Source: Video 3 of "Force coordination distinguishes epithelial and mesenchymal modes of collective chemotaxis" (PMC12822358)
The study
The authors culture clusters of cephalic neural crest cells dissected from Xenopus laevis embryos and compare epithelial and mesenchymal forms of collective movement. Neural crest is known to lower the adhesion protein E-cadherin as it develops, so they vary embryonic stage and E-cadherin level.

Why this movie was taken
It is a chemotaxis assay with three clusters side by side. Left, "St13": cluster from a stage 13 embryo. Middle, "St17": from a stage 17 embryo. Right, "St17+E-Cad": stage 17 cluster overexpressing E-cadherin; the text describes the construct as E-cadherin-GFP, so green is most likely that protein. Left and middle are transmitted light only; right is transmitted light plus green. Explants sit on fibronectin-coated dishes. The chemoattractant comes from heparin beads soaked in SDF1, labelled "SDF1" at the bottom of each panel. The printed clock runs from 00:00 to 08:40 (apparently h:min, about 20 min per frame); whether it applies equally to all panels is not stated. Scale bar 100 µm (left panel).

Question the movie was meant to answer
How does each type of cluster behave over time when an SDF1 source is placed nearby, and do the three conditions differ?

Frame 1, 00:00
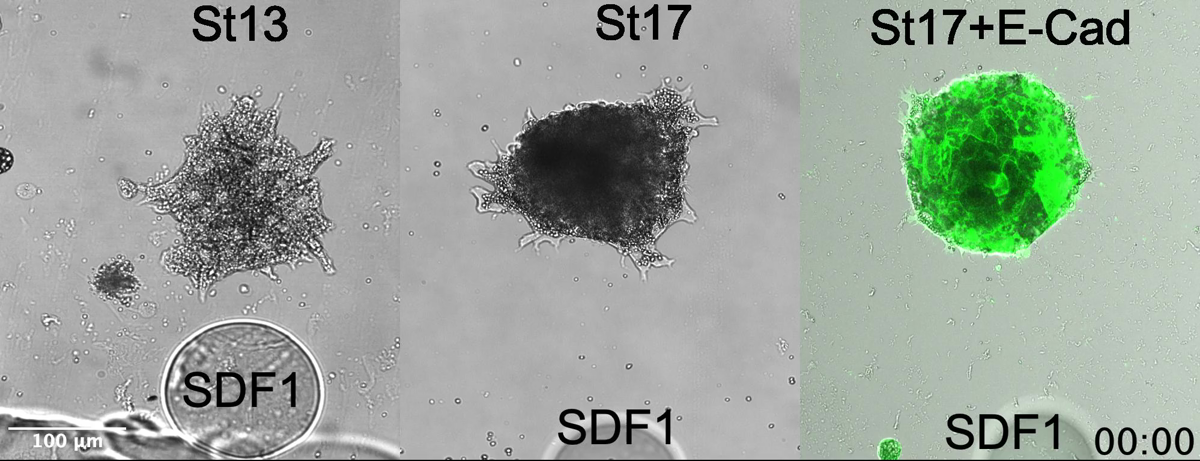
Each cluster is a sheet or mound of Xenopus cephalic neural crest cells, held together by cadherin junctions and gripping fibronectin through integrins. Work in this system shows that SDF1, acting through the receptor Cxcr4, promotes Rac activity and stabilises protrusions at cell edges free of neighbours, while contact suppresses protrusions between cells. Crest cells normally lower E-cadherin before dispersing, and this loss helps contacts drive outward protrusion. The experiment asks whether a cluster's developmental stage and E-cadherin level alter how it moves toward SDF1.

All three clusters are still cohesive and away from their beads. The St13 cells have already attached and extend pointed protrusions around much of the perimeter. The St17 cluster is darker in its middle, probably because yolk-rich cells are piled up there, and its rim cells send thin lamellae and fine processes onto the fibronectin at several corners, so protrusion is not yet clearly biased toward SDF1. The E-cadherin-overexpressing cluster is rounder with only short edge protrusions, consistent with strong cohesion, though incomplete spreading would look similar. E-cadherin-GFP outlines many cells, as expected at junctions, but its level varies between cells. The St13 bead sits much closer, so its cells may experience a different gradient.

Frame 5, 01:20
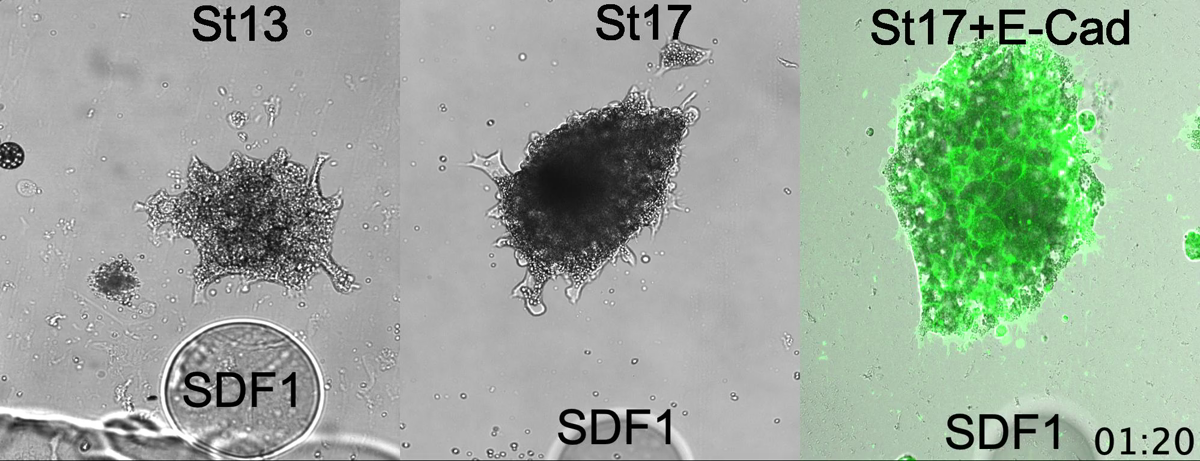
All three clusters shift toward SDF1 but in different ways: net advance in St17, rear contraction in St13, and strongly biased spreading in the E-cadherin cluster. The St17 cells advance their bead-facing edge by roughly 35 µm behind broad lamellae, while much of the opposite side draws in. A lobe on that far side stretches into a neck by 01:00 and is apparently separate by 01:20, so its adhesion to fibronectin probably outlasted its cell-cell contacts under traction.

The St13 cells pull in their rear by about 50 µm, leaving small remnants behind, but their front scarcely advances, so the shift toward the bead is mostly contraction.

The E-cadherin-overexpressing cells flatten into a sheet with about 80% more area, still joined by E-cadherin-GFP outlines. Through one corner the sheet advances about 70 µm toward SDF1, twice as far as the St17 front if the panels share a scale, but its far edge also extends about 25 µm away. Its centre therefore shifts about as far as that of St17 (15-20 µm), by spreading unevenly rather than by moving its rear. Its earlier roundness reflected incomplete spreading at least partly, and does not by itself show stronger cohesion.

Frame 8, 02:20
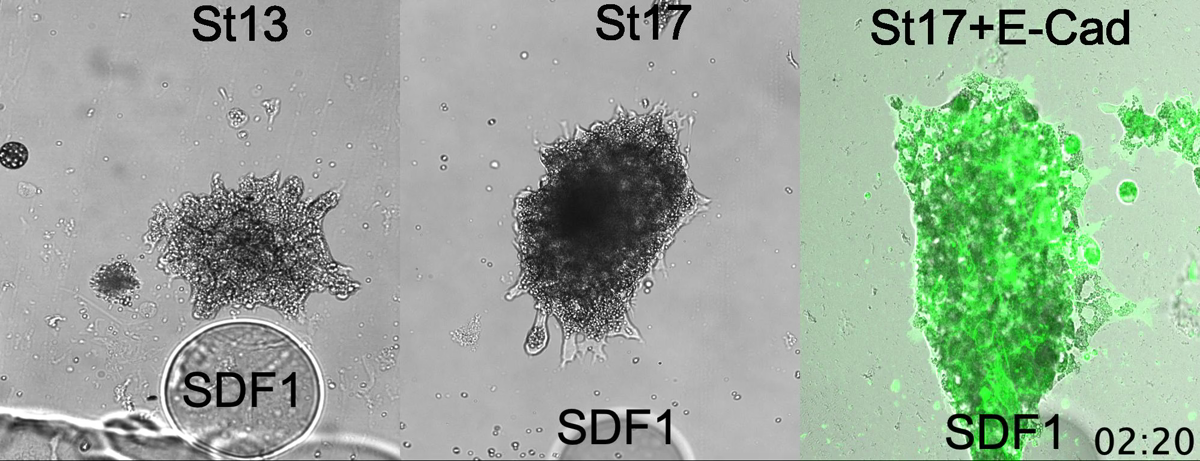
All three clusters now move toward SDF1, and extra E-cadherin does not prevent directed migration. The E-cadherin-overexpressing sheet has gone from biased spreading to translocation: its leading corner tapers into a tongue that is beside the bead by 02:00 and passes out of view, while its far edge draws in by only about 30 µm, so the sheet elongates. Its followers may be pulled through E-cadherin junctions, or may crawl themselves on protrusions hidden beneath their neighbours; a companion movie of epithelial-like clusters shows such internal protrusions polarizing during chemotaxis, but they cannot be seen here. A low-GFP group also spreads sideways, so outward protrusion is not confined to the front.

The St17 cells advance their front by about 40 µm, and separate front lobes give way to a broader leading edge, but the far side moves forward only slightly, so this cluster also stretches. A long lateral protrusion retracts by 02:00, consistent with SDF1 favouring bead-facing protrusions, yet the rear still extends fine processes. One front cell is tethered by a thin neck, and the earlier detached lobe moves away from the bead.

The St13 front now advances to near the bead, so its shift is no longer mainly contraction. Its short remaining path makes speeds hard to compare.

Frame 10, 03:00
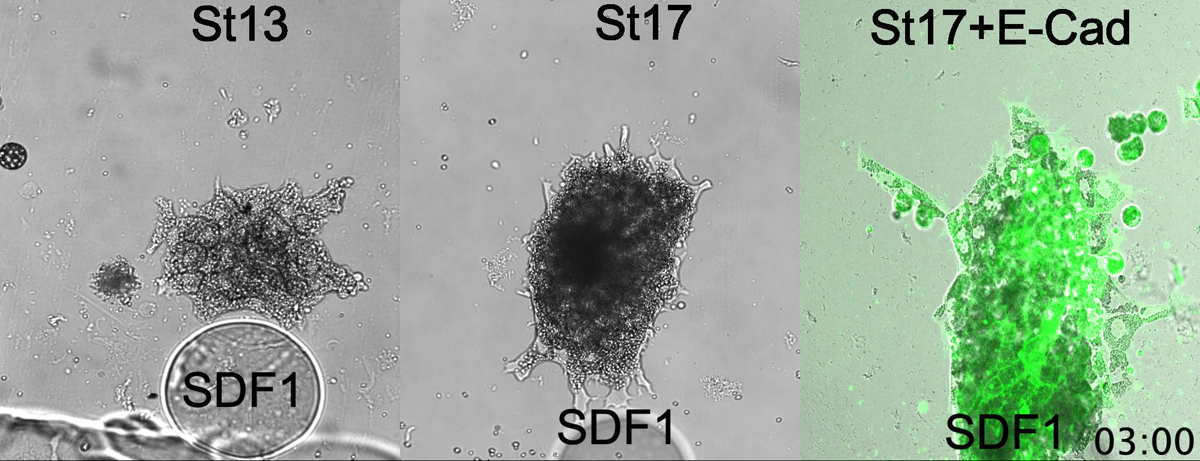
The St17 and E-cadherin-overexpressing clusters keep translocating toward SDF1, while the St13 cluster has essentially arrived. The St17 rear now catches up: front and rear both advance by roughly 35 µm, so the cluster moves as a unit, and its broad front lamellae now almost reach the bead. The tethered front cell's neck shortens and widens until the cell rejoins the front corner; the cluster catching up and surviving cell-cell contacts pulling it in could both contribute. Rear cells still extend processes, so SDF1 biases protrusion without confining it to the front.

In the E-cadherin cluster, the narrow leading tongue has broadened and much of the front is out of view. The rear narrows as it withdraws, but one flank draws out into a trailing strand of cells. A separate group of E-cadherin-GFP-positive cells, which came into view from outside and was not seen to leave the sheet, rounds up from a spread state, probably losing its grip on fibronectin. In earlier work E-cadherin overexpression made crest focal adhesions fewer and smaller (PMC4552721), which would fit.

The St13 front settles against the bead with little further displacement, probably because it is at the source or physically blocked.

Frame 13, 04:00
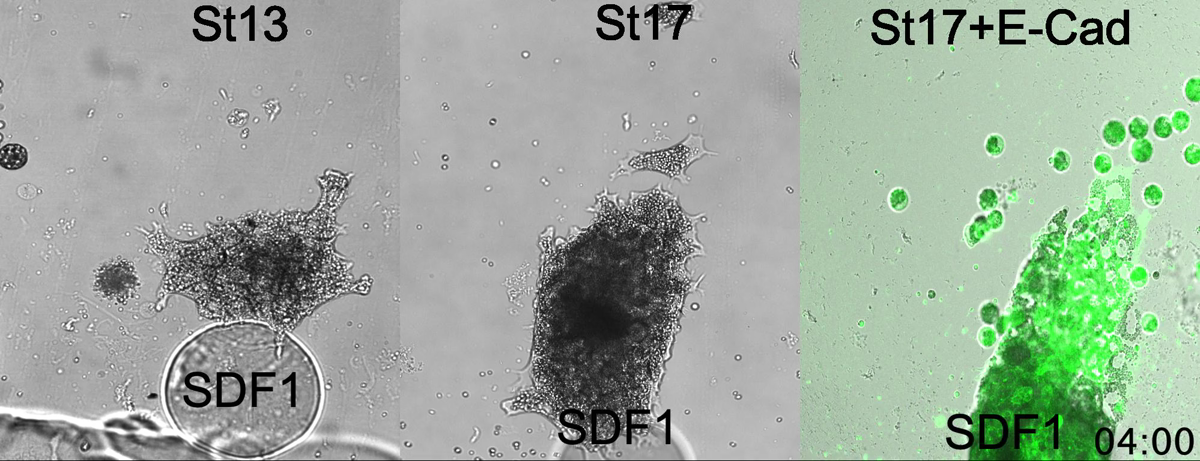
The St17 and E-cadherin-overexpressing clusters keep moving toward SDF1 but lose cells behind them, while the St13 cluster stays in one piece. The St17 front touches the bead at about 03:20 and extends over it by 03:40 while the rear lags, so the cluster stretches. A rear-corner lobe then breaks away, and by 04:00 the main rear has jumped forward. Fibronectin adhesions probably held the lobe until its cell-cell contacts gave way, although its own protrusions may also have pulled outward. It remains spread, with processes on both sides.

The E-cadherin sheet's trailing strand separates by 03:20, then breaks up as the sheet narrows behind. Most of its E-cadherin-GFP-positive cells become rounded individuals and one stays partly spread. The rounded cells have apparently lost their grip on fibronectin rather than crawled away; damage is possible. Extra E-cadherin therefore does not prevent separation here.

The St13 cells draw their rear further toward the bead and extend a thin process over its edge, but one corner stays out as an arm, probably still anchored.

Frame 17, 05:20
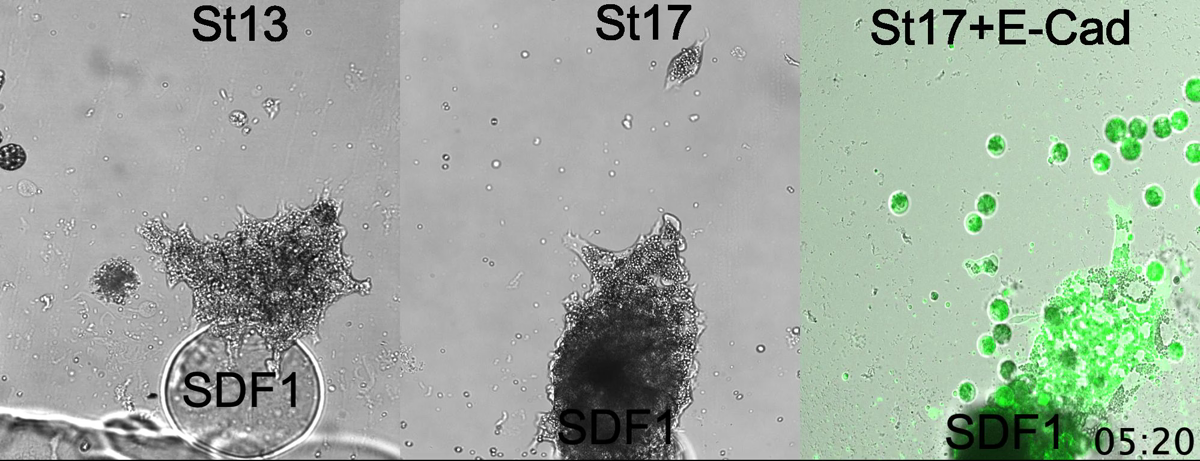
The St17 cells recover a lost group while the main mass moves onto the bead, so separation in this cluster is reversible. The lobe shed from the rear draws close, is bridged by fine processes at 04:40, and has apparently rejoined by 05:00; the rear edge then pulls taut between two corners, as expected when reformed contacts carry tension. Another lobe, probably the one shed at 01:20 that had wandered to the edge of view, also turns back toward the cluster. SDF1 chemotaxis could explain both returns, but Xenopus crest cells are also known to attract each other through C3a (PMC3272547), which this assay cannot separate.

The E-cadherin-overexpressing cells pile into a thick, dark dome beside the bead by 04:40, and the dome sinks mostly out of view by 05:20. The sheet behind keeps moving and draws its rear into one thin strand, while more cells are left along its flank. A cell there spreads, contracts and spreads again, so rounding need not mean permanent loss of grip.

The St13 cells retract their rear arm and extend onto the bead, yet the rear edge still protrudes and barely shifts overall.

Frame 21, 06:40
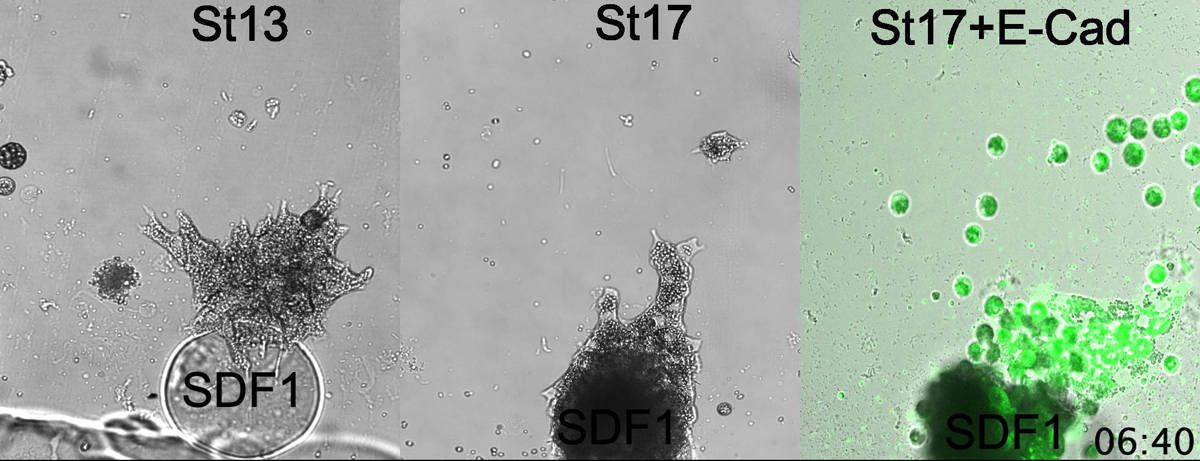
The St17 and E-cadherin-overexpressing clusters gather at the SDF1 source, while St13 holds its place. The St17 cells pile onto the bead and their rear thins under tension: the arm that had rejoined is absorbed, and a group at the opposite rear corner is nearly cut off around 06:00, held by narrow links, then forms a column back to the mass by 06:40. Contacts there are fragile but re-form. The separated lobe moves about 70 µm toward the bead, consistent with attraction to SDF1 or to the cluster.

The E-cadherin-overexpressing sheet reels in its trailing strand while a lamella still points backward, so this looks like tethered retraction. Many flank cells nearest the bead then round and heap up, and the dark mass there enlarges abruptly by 06:40. Cells probably favour each other over fibronectin, although damage or a shifted bead is possible. The two-lobed cell still spread on the flank also rounds up into a single sphere.

The St13 rear draws one corner back into an arm without advancing much.

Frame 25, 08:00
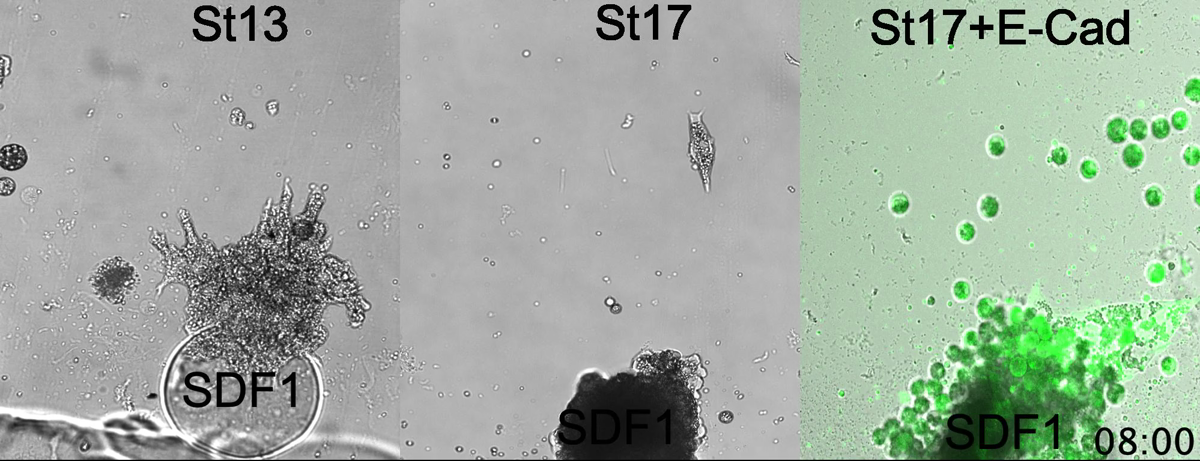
The St17 cells give up most of their visible hold on fibronectin and gather on the SDF1 bead. Their rear column stays stretched until 07:20, then shortens by about 60 µm into the mass by 07:40, a rapid recoil that suggests its trailing adhesions gave way under tension. By 08:00 its cells are rounded and most lamellae around the visible edge have gone, so cell-cell or cell-bead adhesion probably now outweighs fibronectin grip. The separated lobe, probably a single cell from its one visible nucleus, approaches until 07:00, then elongates to about 70 µm along the bead axis with processes at both ends and slides back, so it makes no net approach. In earlier work single crest cells responded poorly to SDF1 and contact restored the response (PMC2913244).

In the E-cadherin-overexpressing cluster, the dark mass drops back by 07:00, so its enlargement at 06:40 was partly a shifting bead or aggregate. Rounded cells then heap up around it, while spread cells behind still carry E-cadherin-GFP; their backward lamella extends, then shrinks. Isolated rounded cells barely move, probably lacking traction.

The St13 cells cover more of the bead while their rear keeps sending out finger-like processes, so arrival does not stop outward protrusion.

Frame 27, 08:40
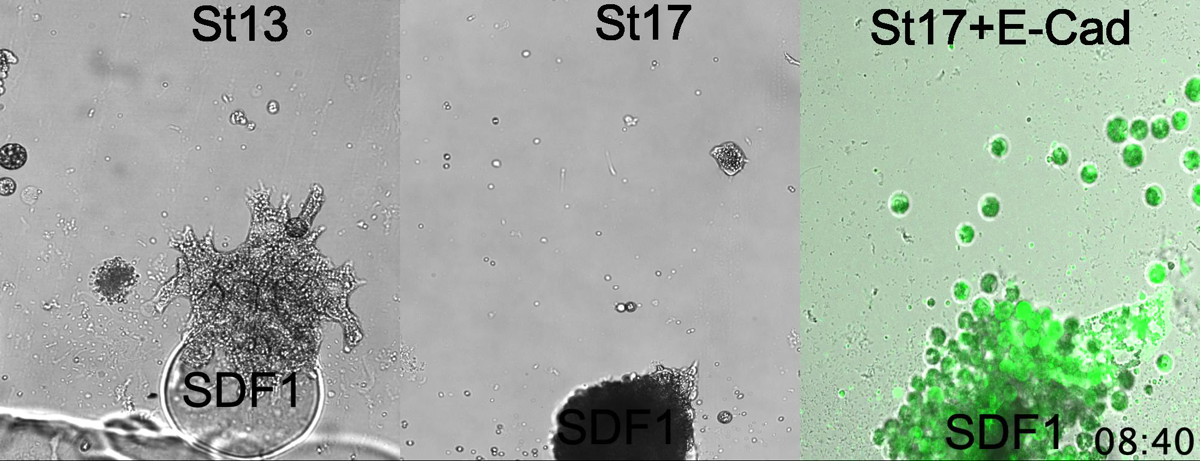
The clusters end the assay at their SDF1 sources, but in different states. The St17 cells draw their last visible rear mound down onto the bead, yet by 08:20 its edge bears short pointed processes that persist at one corner. So the rounding at 08:00 was not permanent, and some of these cells can still protrude. The separated lobe pulls in its long processes, shortens to about half its length, and drifts sideways with little approach. This resembles the pauses in which isolated crest cells collapse their protrusions and reorient (PMC2913244), although released adhesions alone would look similar.

The E-cadherin-overexpressing cells continue to collect as rounded, often strongly GFP-positive cells, while the remaining spread flank pulls its tip inward. That flank's granules are probably yolk platelets, already visible around clear nuclei at 02:20, so they are not by themselves a sign of failing health. Isolated rounded cells stay put.

The St13 cells extend further over the bead and keep reshaping their rear fingers while still spread on fibronectin.

Thus all three reached SDF1, with shedding seen in both St17 conditions. One cluster per condition, at unequal distances, cannot establish that stage or E-cadherin causes these differences.

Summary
Neural crest clusters move by pulling on fibronectin through integrins while cadherin contacts hold the cells together. Other work shows that SDF1, through Cxcr4, stabilises protrusions at free edges (PMC2913244); here we see only the resulting movement. At 00:00 all three clusters are cohesive and short of their beads. The St13 cells first contract their rear (by 01:20), then close the short gap by about 03:00, and afterwards spread onto the bead while their rear keeps protruding. The St17 cells advance front first, then bring up the rear (02:20–03:00), reach the bead at about 03:20–03:40, shed and recover a group (04:00–05:00), and recoil onto the bead by 07:40; another lobe stays behind. The E-cadherin-overexpressing cells first flatten into a sheet, mostly toward but partly away from SDF1, then elongate, with their tip beside the bead by 02:00. A strand and some flank cells round up and stay behind from about 03:20, and from about 06:20 the cluster gathers at the source as a heap of mostly rounded cells.

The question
All three clusters reach SDF1, so neither the earlier stage nor added E-cadherin abolishes directed movement here (00:00, 02:00, 03:40). The E-cadherin front even arrives before the St17 front from a similar distance, if the panels share a scale. They differ in form: St13 stays compact and spread, St17 moves cohesively with partly reversible shedding, and the E-cadherin cluster spreads widely, elongates and leaves a few rounded cells (04:00, 06:40, 08:40); other rounded cells belong to a separate group that came into view. In the companion dispersion movie, with no bead shown, a smaller St17 cluster breaks into separate groups by about 04:20–06:00 while St13 and E-cadherin clusters stay together. St17 cohesion here may therefore owe something to SDF1, or to cluster size. The movie answers the question partly: there is one cluster per condition, St13 starts much closer, and much of the later action is out of view. It cannot rank chemotactic efficiency or assign the differences to stage or E-cadherin. Nor can it show what drives the inner cells; companion movies show protrusions inside epithelial-like clusters that transmitted light would miss.

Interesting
1. The St17 cells lose a rear group and regain it (04:00–05:00), whereas a separately shed lobe, probably one cell, moves about 90 µm toward the bead by 07:00 and then turns back. C3a co-attraction acts on cells within about 300 µm (PMC3272547), so distance alone does not explain the failure; single crest cells follow SDF1 poorly without contacts (PMC2913244). The rejoining is fairly certain; its cause is not. Blocking C3a receptor, or placing shed groups on the far side of the bead, would separate these.

2. E-cadherin-GFP-positive cells round up, and most isolated ones then barely move (04:00–08:40). E-cadherin overexpression is reported to reduce focal adhesions and edge traction in crest clusters but not single-cell motility (PMC4552721), so weakened grip is plausible, and overexpression stress or phototoxicity equally so. The rounding is clear; the cause is a low-confidence guess. A GFP-only control, an adhesion-dead E-cadherin, viability dye and paxillin imaging would test it.

3. The St13 cells keep extending rear processes after arrival (06:40, 08:40), while the St17 cells largely leave the visible fibronectin. Stage may change the balance between protrusion, cell-cell cohesion and substrate grip, with moderate to low confidence because of geometry. Equal starting distances, replicate clusters and traction-force microscopy would test this.

